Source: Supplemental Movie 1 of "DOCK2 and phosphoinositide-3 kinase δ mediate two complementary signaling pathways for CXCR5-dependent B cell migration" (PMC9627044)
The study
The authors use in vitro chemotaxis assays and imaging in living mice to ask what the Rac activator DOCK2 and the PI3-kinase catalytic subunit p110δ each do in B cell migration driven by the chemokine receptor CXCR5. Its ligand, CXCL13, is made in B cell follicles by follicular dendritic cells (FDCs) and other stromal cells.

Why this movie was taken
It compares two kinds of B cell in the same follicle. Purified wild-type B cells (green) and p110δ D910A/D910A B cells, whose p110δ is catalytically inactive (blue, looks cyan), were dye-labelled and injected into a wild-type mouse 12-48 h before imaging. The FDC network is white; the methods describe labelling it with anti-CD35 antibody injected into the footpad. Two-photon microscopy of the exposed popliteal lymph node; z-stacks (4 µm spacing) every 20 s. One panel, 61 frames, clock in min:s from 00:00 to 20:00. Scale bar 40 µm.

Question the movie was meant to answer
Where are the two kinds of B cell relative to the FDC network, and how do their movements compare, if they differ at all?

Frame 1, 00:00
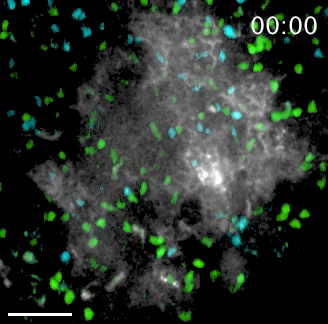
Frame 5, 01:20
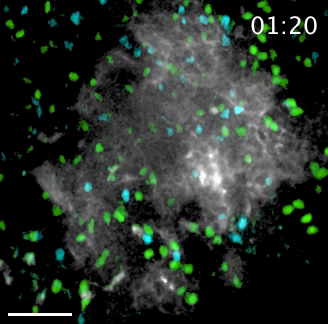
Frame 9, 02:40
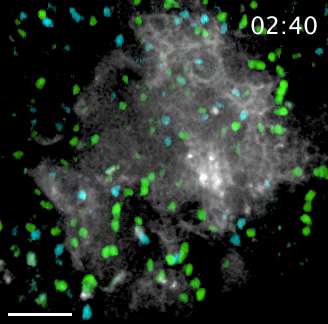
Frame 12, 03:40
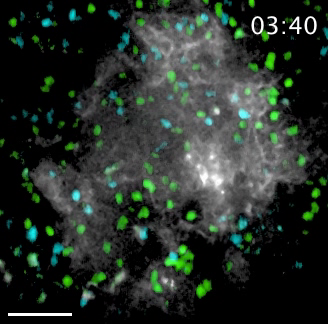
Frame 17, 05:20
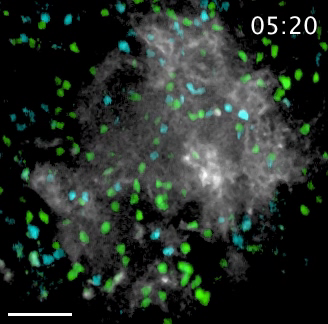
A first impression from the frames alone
The two kinds of B cell occupy different sides outside the FDC network. Seen: from 00:00 the right flank holds almost only wild-type cells, while mutants are common in the left and upper-left surround and at the lower right edge. The bias persists and strengthens late, so it does not mix away in 20 min although both kinds crawl. The background asks about position relative to FDCs, but this is a side-to-side difference. Inference: the slower mutants may stay nearer an entry site, the sides may differ in depth or distance to the T zone, or local cues (EBI2 ligands, CCL21) may sort cells that differ in PI3K signalling.

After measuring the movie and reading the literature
Mutant B cells are scarce on one flank
Beside the right edge of this one lymph-node follicle, tracked B cells were almost all normal (27 of 28 tracks) while the left surround was mixed, but so few cells are involved and they mix so slowly that chance patchiness could produce it, and no cause was tested.

First, what does not support a biological reading: there is one field, no second movie, and no test that allows for choosing the region singles out the bias reliably. A scan over all windows outside the FDC network finds a mutant deficit at p below 0.05 in 1 of 5 frames. Rotating or mirroring the mutant pattern usually gives no more overlap with wild-type cells than the real one has, so segregation beyond each kind's own clumping is not shown, although that test is weak. In simulated well-mixed cells a fixed flank is this poor in mutants in 35 of 400 runs.

What is seen is nevertheless in the pixels. The right flank averages 6.6 wild-type and 0.6 mutant cells per frame, the left flank 8.4 and 5.1; 1 of 28 right-flank tracks is mutant, against 22 of 60 on the left. It holds at every threshold and in raw views. The gap persists but does not strengthen steadily: it narrows in mid-movie, then widens as more, brighter and larger mutant objects appear on the left.

Lasting 20 minutes adds little. Mutants are slower than wild-type here (4.4 v 6.0 µm/min), as the paper reports, and at the measured spread mixing across the field would take about 5 hours for wild-type and 16 for mutants. Unevenness present at the start should still be there at the end. I therefore favour chance patchiness, at about 60%. Against it, same-kind neighbours are enriched in some frames and the deficit never reverses.

I first suspected a depth difference, because mutants are rarer where wild-type cells look bright and large. The follow-up went against that as a main cause: around equally bright wild-type cells, neighbours are 12% mutant on the right and 50% on the left, and mutant brightness shows no relation.

The other causes are untested. Lingering near an entry vessel has a precedent at 40 minutes in WNK1-deficient B cells, but transfer here was 12-48 hours earlier, and homing of PI3Kδ-inactive cells to peripheral nodes is described as normal. Sorting by CCL21 is disfavoured because mutants respond to it normally. EBI2 is left open by the authors.

Figure 3D prints the first frame, with its green flank, but neither text nor figures discuss sidedness. Three-dimensional maps over the authors' other fields, with vessels shown and dyes swapped, would decide. For now this is a property of one field, not of the mutation.

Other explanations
1. The two sides sample different depths (about 15%; I held this higher before a further test). For: mutant fraction falls where isolated WT cells look brighter and larger (24 tiles, rho -0.54 and -0.58; repeated on 3 other grids). Against: it weakens without the right flank (rho -0.39 to -0.62 for brightness) and is inconsistent on the left alone (-0.06 to -0.54); mutant brightness and size show no relation (p 0.20-0.95); and around equally bright WT cells (peak 140 or more) neighbours are 0.117 mutant in the right flank but 0.495 on the left. Brightness as depth is itself an assumption.
2. Slower mutants stay near an entry vessel (about 12%). For: mutants are slower here (4.4 v 6.0 µm/min) and in Fig. 3E-H; WNK1-deficient cells linger around vessels at 40 min. Against: 12-48 h had passed, and homing to peripheral nodes without PI3Kδ activity is described as normal. No vessel is displayed.
3. Blue dye lost on the right (about 7%). For: display is clipped and right-flank mutant objects are small and dim. Against: bright cyan cells just inside the right border and at lower right; same at every threshold. Dyes were switched between experiments, not in this field.
4. Sorting by EBI2 ligands or CCL21 (about 6%). For: authors leave GPR183 signalling open. Against: normal response to CCL21 (Fig. 1C); no cue seen.
5. Segmentation error: negligible.

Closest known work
Nearest opened: PMC9872328 (WNK1). Same: a migration-defective B cell lies in different places from controls, more in vessels and perivascular space 40 min after transfer, and is slow in follicles at 24 h. Differs: another gene and time, vessel-related not side-to-side, quantified over images and mice.
PMC9627044 (source, opened): same field and motility defect, no positional analysis.
PMC9715433 (opened): T and B cells cross popliteal HEVs at hot spots, so patchy entry is plausible; no mutants.
Abstract only: PMC4209795 (EBI2 positions B cells); PMC3757018 (p110δ in spleen stroma alters T cell localization).
Left as new: only an undescribed one-field imbalance, 1 mutant of 28 right-flank tracks; no established effect of p110δ.

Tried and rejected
Depth as the main account: weakened by the brightness-matched neighbour test and by absence of any relation with mutant brightness. An early 145-window correlation used overlapping windows and was discarded. Threshold effect (none). Blue dye invisible at right as sole cause. Steady late strengthening (not monotonic). Persistence as evidence of sorting. Segregation beyond each kind's own clumping (not shown, low power). Positive control: same tracks recover the paper's speed difference in direction; speeds are projected, so lower than the paper's 3D values. Literature: 6 searches found no side-to-side p110δ bias; subscription papers were not covered.

